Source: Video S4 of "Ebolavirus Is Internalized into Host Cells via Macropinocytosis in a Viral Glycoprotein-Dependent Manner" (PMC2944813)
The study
The authors label Ebola particles with a fluorescent dye and film them on living Vero cells (African green monkey kidney epithelium), to test which uptake routes the particles use. The particles are either EbolaΔVP30, a biologically contained virus lacking the VP30 gene, or virus-like particles; both resemble authentic virus in shape.

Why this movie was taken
It is part of the test of the caveolar route. The cells express caveolin 1 fused to eGFP (green), which marks caveolae. The particles carry the lipophilic dye DiI in their envelope (red). They were adsorbed to the cells for 30 min on ice, then the cells were warmed to 37°C and imaged by confocal microscopy (40x objective), one image every 20 s, during a stated 15 min incubation. The caption heading says virus-like particles, but its text and the paper say EbolaΔVP30 virions. Single panel, two colours merged; no clock or scale bar is visible in the frames supplied.

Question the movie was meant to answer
How are the red particles positioned relative to the green caveolin-1 signal over time after warming, and do the two signals overlap or not?

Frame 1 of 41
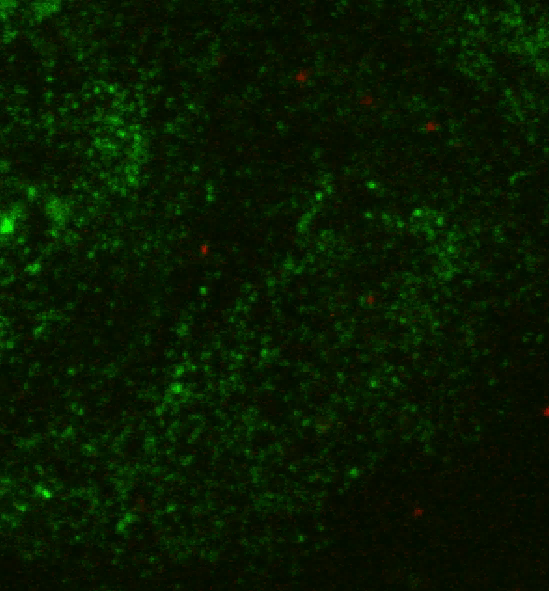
These Vero cells carry caveolin-1-eGFP, the coat protein that oligomerises with cavins to shape caveolae, cholesterol-rich membrane pits roughly 60-80 nm wide. In other cells most caveolae sit fairly still at the plasma membrane, and a minority pinch off through dynamin and travel inward. Ebola particles, about 80 nm across but often a micrometre or more long, first attach to surface receptors and lectins through their glycoprotein. Chilling permits this binding but blocks endocytosis, so warming releases a roughly synchronised uptake. If caveolae carry the virus, DiI-labelled envelopes should come to coincide with caveolin-1 puncta and move with them.

At this start, caveolin-1 is spread over the cells as many fine puncta, as expected for surface caveolae, with denser patches and a few large bright spots that are probably clusters or internal caveolin-bearing compartments. About seven or eight particles are discernible, scattered singly, and most lie in caveolin-poor gaps; the clearest one is separated from its nearest bright punctum. They are probably still bound at the surface, though one optical plane cannot prove that. No convincing overlap is evident yet, but this is only the baseline: particles may be recruited later, and a chance overlap at this resolution would not by itself show uptake.

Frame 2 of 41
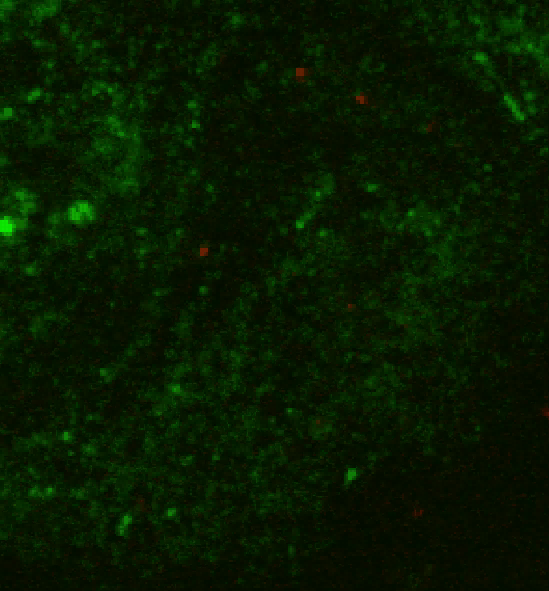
The view has probably moved to another depth of the cell within the first 20 s, so this image shows a different caveolin layer more than newly moving caveolin. The virus particles at the edge of view, over the caveolin-free area and beside the upper group fall to roughly half their brightness or less without moving, while two neighbouring particles hold or brighten; bleaching would dim them all. In the same step the fine puncta, expected of surface caveolae, soften, and a large, lobed caveolin-rich body and short rod-like structures become clear. That is too fast for new caveolin synthesis. These compartments were probably already present at another depth, although some could have travelled in. In other cells, overexpressed caveolin-1 accumulates in late endosomes (PMC4921483), so they may be internal compartments rather than surface caveolae. The softened puncta do not show that caveolae disassembled, since image compression smooths them too.

Most particles keep nearly the same positions, as expected if they are still tethered at the surface. One faint particle may have shifted sideways, though another could have come into focus instead. None lies in the large caveolin bodies, and the clearest particle remains apart from its neighbouring punctum, so caveolin recruitment is not evident yet.

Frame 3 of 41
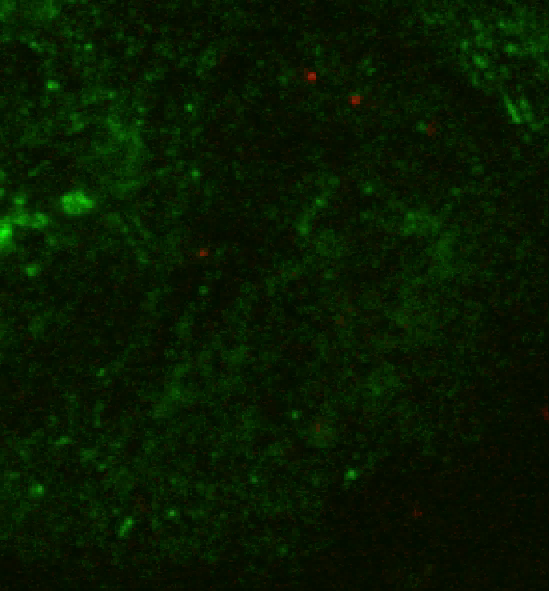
Some virus particles are now moving independently of caveolin-1. Of the two brightest, the upper one shifts by more than its own width toward its neighbour and the neighbour moves slightly the opposite way, while the clearest central particle barely moves. Drift of the whole cell would have carried them all together. The mobile pair is probably diffusing with bound receptors, being pulled by cortical actin, or already in vesicles; one step cannot tell these apart. Neither carries a visible caveolin punctum with it.

The lobed caveolin body persists, slightly displaced and fuller, so it is a lasting compartment and not a passing flicker. The neighbouring cluster has rearranged into a chain of bodies, as moving, possibly tethering or fusing endosomes could do, but no virus is evident in either. A caveolin punctum now sits beside a dim particle near the upper pair. They touch at most, so this would count as recruitment only if they stayed and moved together.

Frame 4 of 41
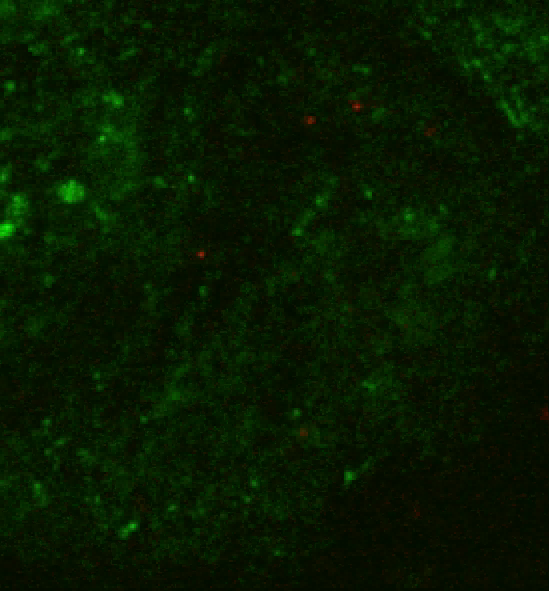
One virus particle has now probably come loose from its local tether, and it travels without caveolin-1. The upper of the bright pair jumps several of its own widths, far more than in the previous step, while its partner shifts slightly and the central particle stays put. Motor-driven vesicle transport or fast sliding on mobile receptors could explain the jump, and at 20 s sampling one particle could also have left focus as another entered. A fainter particle also moves sideways, away from a diffuse caveolin patch.

The dim particle that had a caveolin punctum beside it stays in place, but the punctum is gone. That contact was brief, which argues against stable caveolar capture there.

The lobed caveolin body has become compact and rounder, and its neighbouring chain has regrouped into fewer, larger bodies, as expected of remodelling endosomes, although rotation through the optical plane could look similar. A short caveolin-positive rod now lies beside the rounded body, perhaps a tubule or passing carrier. None contains visible virus.

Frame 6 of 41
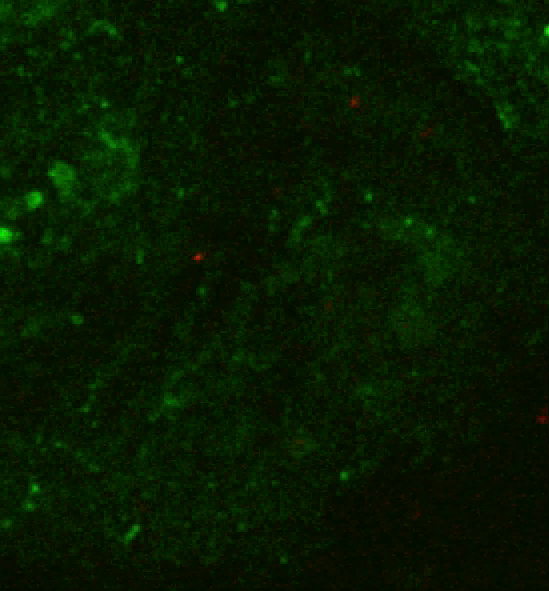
A virus particle is probably travelling fast across the field, with no visible caveolin-1 beside it. The particle with the lower position in the bright pair leaves its place; 20 s later a dimmer one lies seven to nine particle widths away, in the direction of the central particle, and by this frame a fainter one lies a few widths farther along the same line. A fast, then slower run that also leaves focus would fit motor-driven vesicle transport or sliding on mobile receptors, though 20 s sampling cannot prove it is one particle. Without a membrane marker or depth series, the dimming does not show that it went inward. Its former partner and the central particle hold nearly still, the latter still apart from its neighbouring punctum.

The lower dim particle fades over a weak, diffuse caveolin patch, which it also touched 20 s earlier. Both are blurred, so this is a candidate contact that needs to be followed.

Caveolin-rich bodies keep meeting and separating: the rounded body briefly carries a brighter lobe, then appears alone with a separate compact body on its other side. Docking and release of endosomes, or overlap in depth, could explain this; no virus is evident in either.

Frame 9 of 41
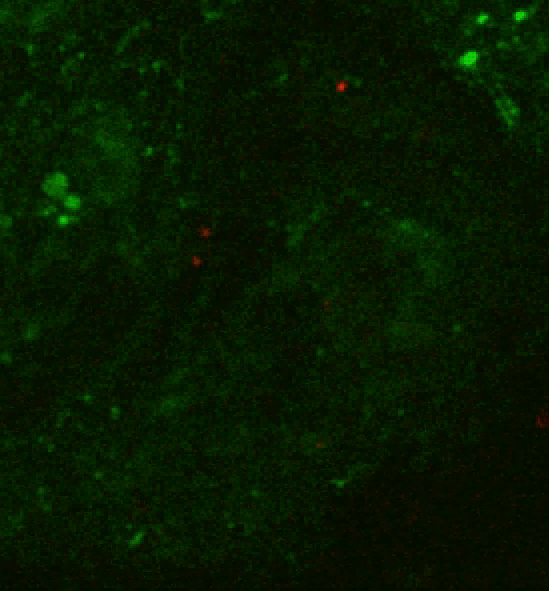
Most virus particles and bright caveolin-1 are still moving separately, while one dim particle lingers at a diffuse caveolin patch. A second particle arrives near the central one within 20 s and then holds there for 40 s, the two staying a few particle widths apart in a caveolin-poor gap. It may be the earlier runner, since it lies roughly onward along its path and the faint spot left behind is gone; a different particle entering the plane is equally possible. If it is the runner, it has come back into focus. The upper particle creeps, then shifts sideways, with no caveolin punctum travelling with it.

The lower dim particle slips from the centre of the diffuse patch to its edge and then partly back, never more than about two of its own widths from the centre. This is lasting proximity, but the particle moves over the patch instead of locking on to it, so it does not look like stable capture. The patch has no caveola-sized punctum and may be a compartment at another depth.

Caveolin-rich bodies gather around the rounded one, first one lobe, then several touching bodies, probably endosomes docking. Others appear abruptly in the neighbouring cell, by transport or a focus shift, since fine puncta soften too. None visibly contains virus.

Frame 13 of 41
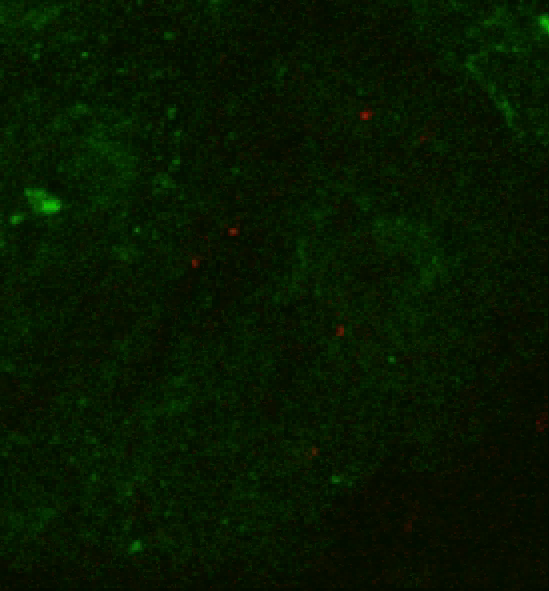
Virus particles are now showing several kinds of behaviour, none with a bright caveolin-1 partner. The central particle holds its place for the whole 80 s, as if firmly tethered. Its newly arrived neighbour swings away, partly back, farther out, then back again, ending somewhat farther from it than before. Such reversals suit a loosely confined particle sliding on receptors, or a vesicle switching between opposing motors. A third particle advances for about a minute, then steps sideways, while the upper one makes a large move and slows. Separate paths rule out whole-cell drift, but do not show whether these particles have been internalised.

The lower dim particle is still over the diffuse caveolin patch at first, making about three minutes of proximity. The patch then fades and the particle lies off its centre, so no bond between them is shown.

The caveolin bodies crowd into one mass, dim, then return as a bright, angular body with a small satellite. A streaky caveolin region nearby and the fixed particle at the edge of view both brighten as that mass dims and fade as it returns, so a focus shift probably explains much of this. I therefore would not read the regrouping as proven fusion. No virus is evident in these bodies.

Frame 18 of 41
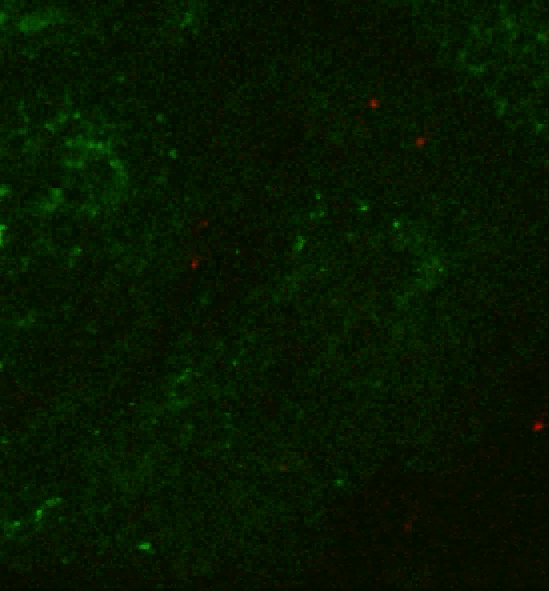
The virus particles keep to separate paths without caveolin-1, but the optical plane has probably shifted, so some changes here reflect depth. Two particles that barely move, one beside the upper particle and one at the edge of view, brighten from dim to clear. Meanwhile the central particle's neighbour swings in, nearly vanishes and returns dim, and the third particle advances, slows and is lost. Its loss could mean inward transport or simply leaving focus. The upper particle steps back and forth with little net progress, as a confined particle would, while the central one stays tethered.

The large caveolin body breaks into weak patches as an arc of caveolin puncta sharpens nearby over about a minute. This may be internal compartments around the nucleus or Golgi, though a plane change could reveal structures already there. No virus lies in the arc. The lower particle, now drifting and very faint over diffuse caveolin, is too weak to count as overlap.

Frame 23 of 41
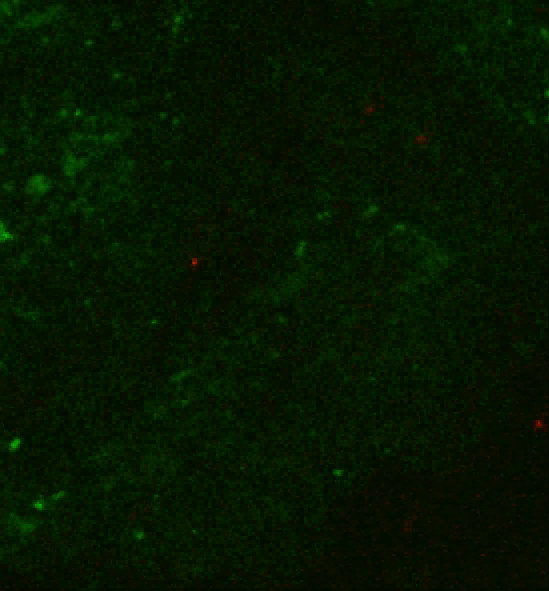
The virus particles remain either tethered or confined, and none gains a caveolin-1 partner, although about seven minutes at 37°C should have allowed uptake to begin. The central particle stays fixed for all 100 s in its caveolin-poor gap. Its neighbour brightens, dims and swings back and forth before disappearing, and the upper particle moves out and returns, so both look confined, whether on surface receptors or in vesicles. The neighbour vanishes as the upper pair dims, so leaving focus is a likelier explanation than membrane fusion diluting the DiI. The lower particle sharpens for one frame away from any caveolin punctum, then is lost, which further weakens its earlier candidate contact.

The caveolin arc briefly closes into a ring around a caveolin-poor centre, then fades. Rounded caveolin bodies appear at its rim, and one ends clearly apart from it. They are probably mobile endosomes around a larger organelle, though depth changes contribute. They contain no visible virus.

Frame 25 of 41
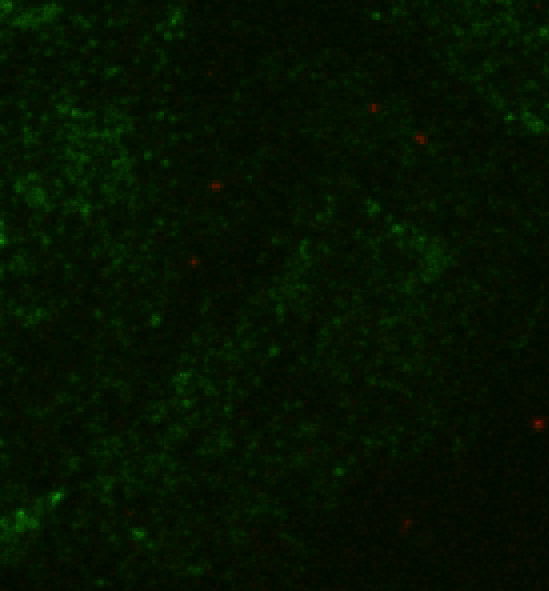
The missing virus particle is back, so membrane fusion diluting its DiI now looks unlikely. A particle reappears near the central one within 20 s, then moves about three of its own widths farther away by the next frame. If it is the same particle, it is still mobile, on surface receptors or in a vesicle, and had probably only left the plane. The central particle stays tethered and its nearest bright caveolin-1 punctum also holds its place, with the gap between them unchanged. The upper particle steps out and returns, while its partner stays still. No particle has a convincing caveolin partner at about eight minutes.

Fine caveolin-1 puncta reappear across the cells in a single step, but this is probably restored image detail and not caveolae forming or returning to the surface: the caveolin and virus signals drop together, even over the area without cells, as when a compressed movie is refreshed. The dimming of the larger bodies in that step therefore has no biological reading. The return of the puncta does support the view that their earlier softening was not disassembly. The rounded body lies among small neighbouring puncta, too blurred to call docking; none visibly contains virus.

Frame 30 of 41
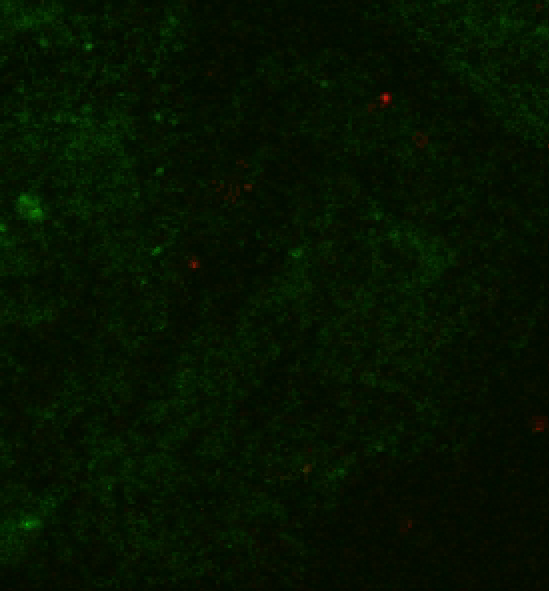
A virus particle now comes close to caveolin-1, but most still behave independently of it. The newcomer appears low in the cell, sharpens, then steps several of its own widths toward a caveolin punctum within 20 s. It ends short of that punctum, faint and overlying a weak caveolin signal in this one image. This is a candidate contact; capture would require the two to stay together and move as one.

The central particle remains tethered, with a short caveolin rod nearby but clearly apart. Its mobile neighbour keeps shifting back and forth and fades, as a confined particle wandering through the plane would; the faint streaks where it had been are image residue. The upper particle creeps away from its partner and sharpens while that partner blurs into a ring and the fixed particle at the edge of view dims, so the upper particle probably lies at a different depth from those two. That does not show which is internalised.

The rounded caveolin body meets a neighbouring body, appears lobed, rounds up, then shows two bright lobes. Docking or partial fusion of endosomes would fit, as would rotation; no virus is evident inside. Fine caveolin puncta soften again, probably with focus.

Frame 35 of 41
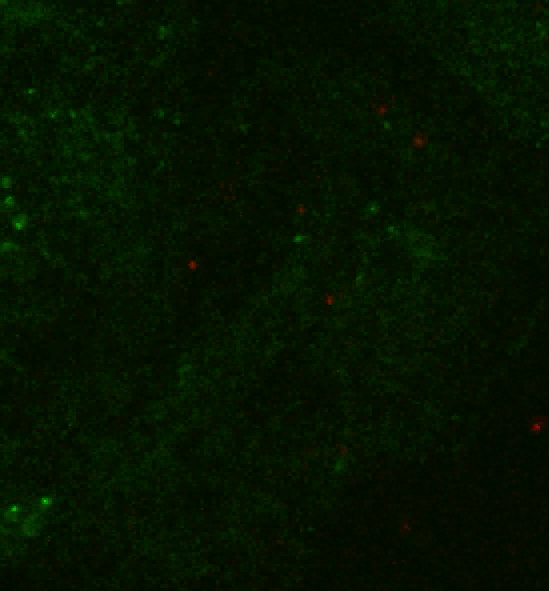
Virus particles travel and pause near caveolin-1, but none clearly joins it by about 11 minutes. The central particle's neighbour probably leaves its confined area, running several of its own widths per 20 s before turning and slowing short of a caveolin punctum. Motor-driven vesicle transport or fast sliding on receptors would fit.

The lower candidate contact does not hold: the caveolin signal beneath that particle is gone in the next image, then the particle is lost, reappears away from the punctum, and a faint one now sits just beside it. A punctum also newly appears beside the upper particle; both pairs are adjacent rather than merged. Another particle appears mid-cell and nearly stops, without a punctum.

The upper particle brightens as its partner and the edge particle dim, and the reverse, supporting different depths and a wavering focus. The large caveolin body splits, fades and returns as a row of smaller bodies; endosome fission is possible, but focus contributes. None visibly contains virus.

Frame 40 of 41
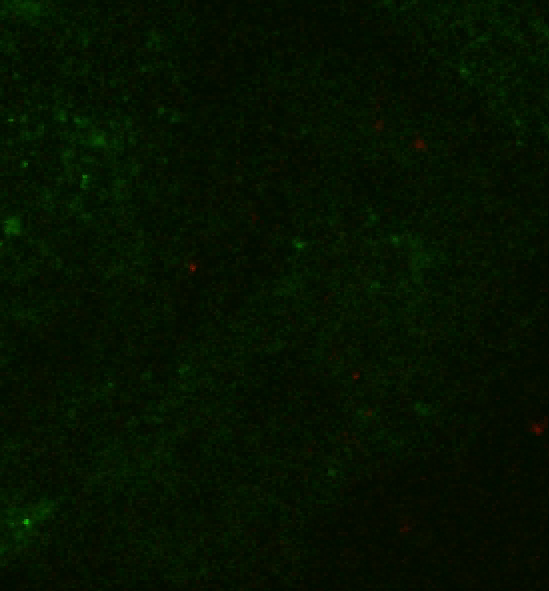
The remaining candidate contacts between virus and caveolin-1 come apart, so at about 13 min the particles still move without it. The lower particle overlies a weak caveolin signal for one image and has lost it 20 s later, while it and the neighbouring punctum shift in opposite directions; the particle then fades. The punctum beside the upper particle is gone in the next image. The runner that slowed short of a punctum turns back toward its earlier area, then dims, while that punctum stays near its place.

The mid-cell particle, which had nearly stopped, covers many of its own widths in 40 s, slips back, pauses, then advances again. If it is one particle, this stop-and-go motion suggests motor-driven vesicle transport, though sliding on receptors remains possible. The central particle stays tethered.

Caveolin-rich bodies still regroup, and a rod and compact bodies appear in the dense patch, through traffic or focus; none visibly contains virus. Lack of lasting co-movement argues against caveolae as these particles' main carrier, but cannot exclude brief or out-of-plane uptake. Other work in Vero and HEK293T cells found no significant overlap of Ebola-like particles with caveolin-1 and favours macropinocytosis-like uptake (PMC2940741), which this movie does not test.

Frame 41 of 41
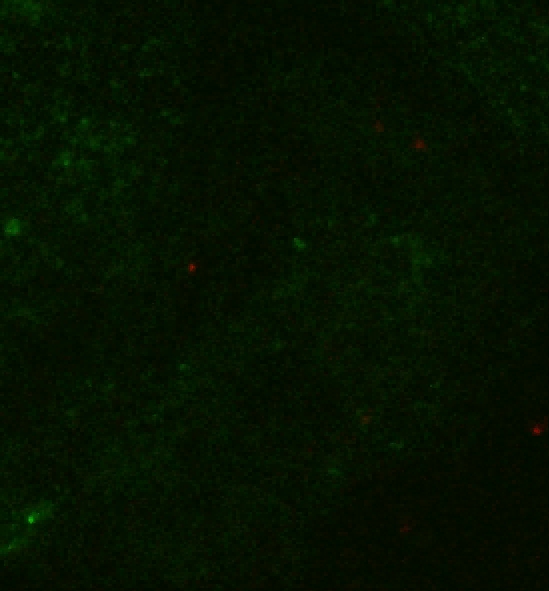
Virus and bright caveolin-1 puncta end the movie as they began, separate, about 13 min after warming. The central particle is still tethered in its caveolin-poor gap, and the upper pair and the particle at the edge of view also hold their places. The clear mid-cell particle is lost within 20 s, while a faint signal farther along the same stretch sharpens slightly. One fast step could explain this, but that faint particle was already there, so one particle leaving focus as another enters is at least as likely. The faint one lies over weak, diffuse caveolin, but no bright punctum accompanies either.

Caveolin compartments keep changing in view: the rod and compact bodies in the dense patch are gone, through traffic or focus, while the rounded body persists without visible virus.

Across the movie, no particle joined a bright caveolin punctum or moved with one. The longest association was a dim particle wandering over a diffuse caveolin patch for about three minutes, and two other overlaps with weak signal lasted one image each. This argues against caveolae carrying most of these particles, although few were followed, in one plane, and none was shown to be internalised. It does not identify the route they use instead.

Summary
Ebola particles bind surface receptors on ice, and warming to 37°C permits endocytosis. Caveolin-1-eGFP reports caveolae and internal caveolin-bearing compartments. At 0 min caveolin-1 forms fine puncta, with the particles mostly in gaps. By 20 s large caveolin-rich bodies come into view, and they appear to travel, touch and regroup throughout. They are probably endosomes, but their dimming and return largely follow a wavering focus: they fade when the fixed particle at the edge of view sharpens, and return when it blurs. The fine puncta tend to sharpen with that fixed particle, so the large bodies lie at a different depth.

Some particles soon move independently, with jumps at about 1 min. Others turn back repeatedly, as if confined, and a mid-cell particle advances in stops and starts near 12-13 min, suggesting motor transport. The central particle, one of the upper pair, the edge particle and a dim one in a caveolin-free area stay nearly fixed. Comparing the first and last images, these four shift by about the same small amount, so field drift probably explains their net displacement. They may be firmly tethered to cells or stuck to the substrate; in the study's movie of particles lacking the glycoprotein, particles also stay fixed. The movie ends at about 13 min without shared movement with bright caveolin puncta.

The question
Most particles lie apart from bright caveolin-1 puncta from start to finish, and none stays joined to one or travels with it. Frames 1, 4, 18 and 41 show this separation. In frames 2-11 one dim particle wanders over or beside a diffuse caveolin patch for about three minutes without locking on to it. Frames 30 and 37 each show a particle over weak caveolin signal for a single image, and the frame 35 pairs are adjacent and separate by frame 40.

The movie answers partly: among about 160 particle sightings none coincides with a bright punctum, where chance alone would give about two. In the study's SNX5 movie about a third of sightings pass the same test, so such overlap would have been detectable. This argues against caveolae as their main carrier. Few particles were followed, in one wavering plane at 20 s intervals. Internalisation was not demonstrated, and fixed particles may never have entered. The edge particle and the one in the caveolin-free area cannot test overlap. Dim caveolae could be missed, the more so late, as the caveolin signal weakens and compression smooths fine detail; the abrupt change at frame 25 is an image refresh.

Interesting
1. Fixed and mobile particles coexist. The fixed ones could be held by many receptors or actin, or stuck to glass; the mobile ones could be sliding on receptors or inside vesicles. The mobile upper particle brightens when the fixed edge particle dims, so it lies at a different depth, but this does not prove entry. I am confident of the difference, but not of its cause. A membrane marker, an acid wash or quencher to reveal surface particles, and actin or microtubule inhibitors would separate these.

2. Caveolin-rich bodies repeatedly touch, become lobed and separate (frames 3-13, 30-35). They could be endosomes docking or dividing, perhaps loaded by overexpressed caveolin-1, which accumulates in late endosomes in other work (PMC4921483) and can also form inclusions (PMC5144149). Confidence is moderate for some movement and low for fusion, since focus changes mimic both. Fast three-dimensional imaging with Rab5, Rab7 and cavin markers, and caveolin tagged at its own gene, would test this.

3. A caveolin arc sharpens by frame 18 and briefly closes into a ring before frame 23. It may outline the Golgi, the nucleus or a large vacuole. Confidence is low: it sharpens while the fixed edge particle comes into focus, so a plane change probably reveals an existing structure. Golgi, nuclear and fluid-uptake markers in z-stacks would identify it.

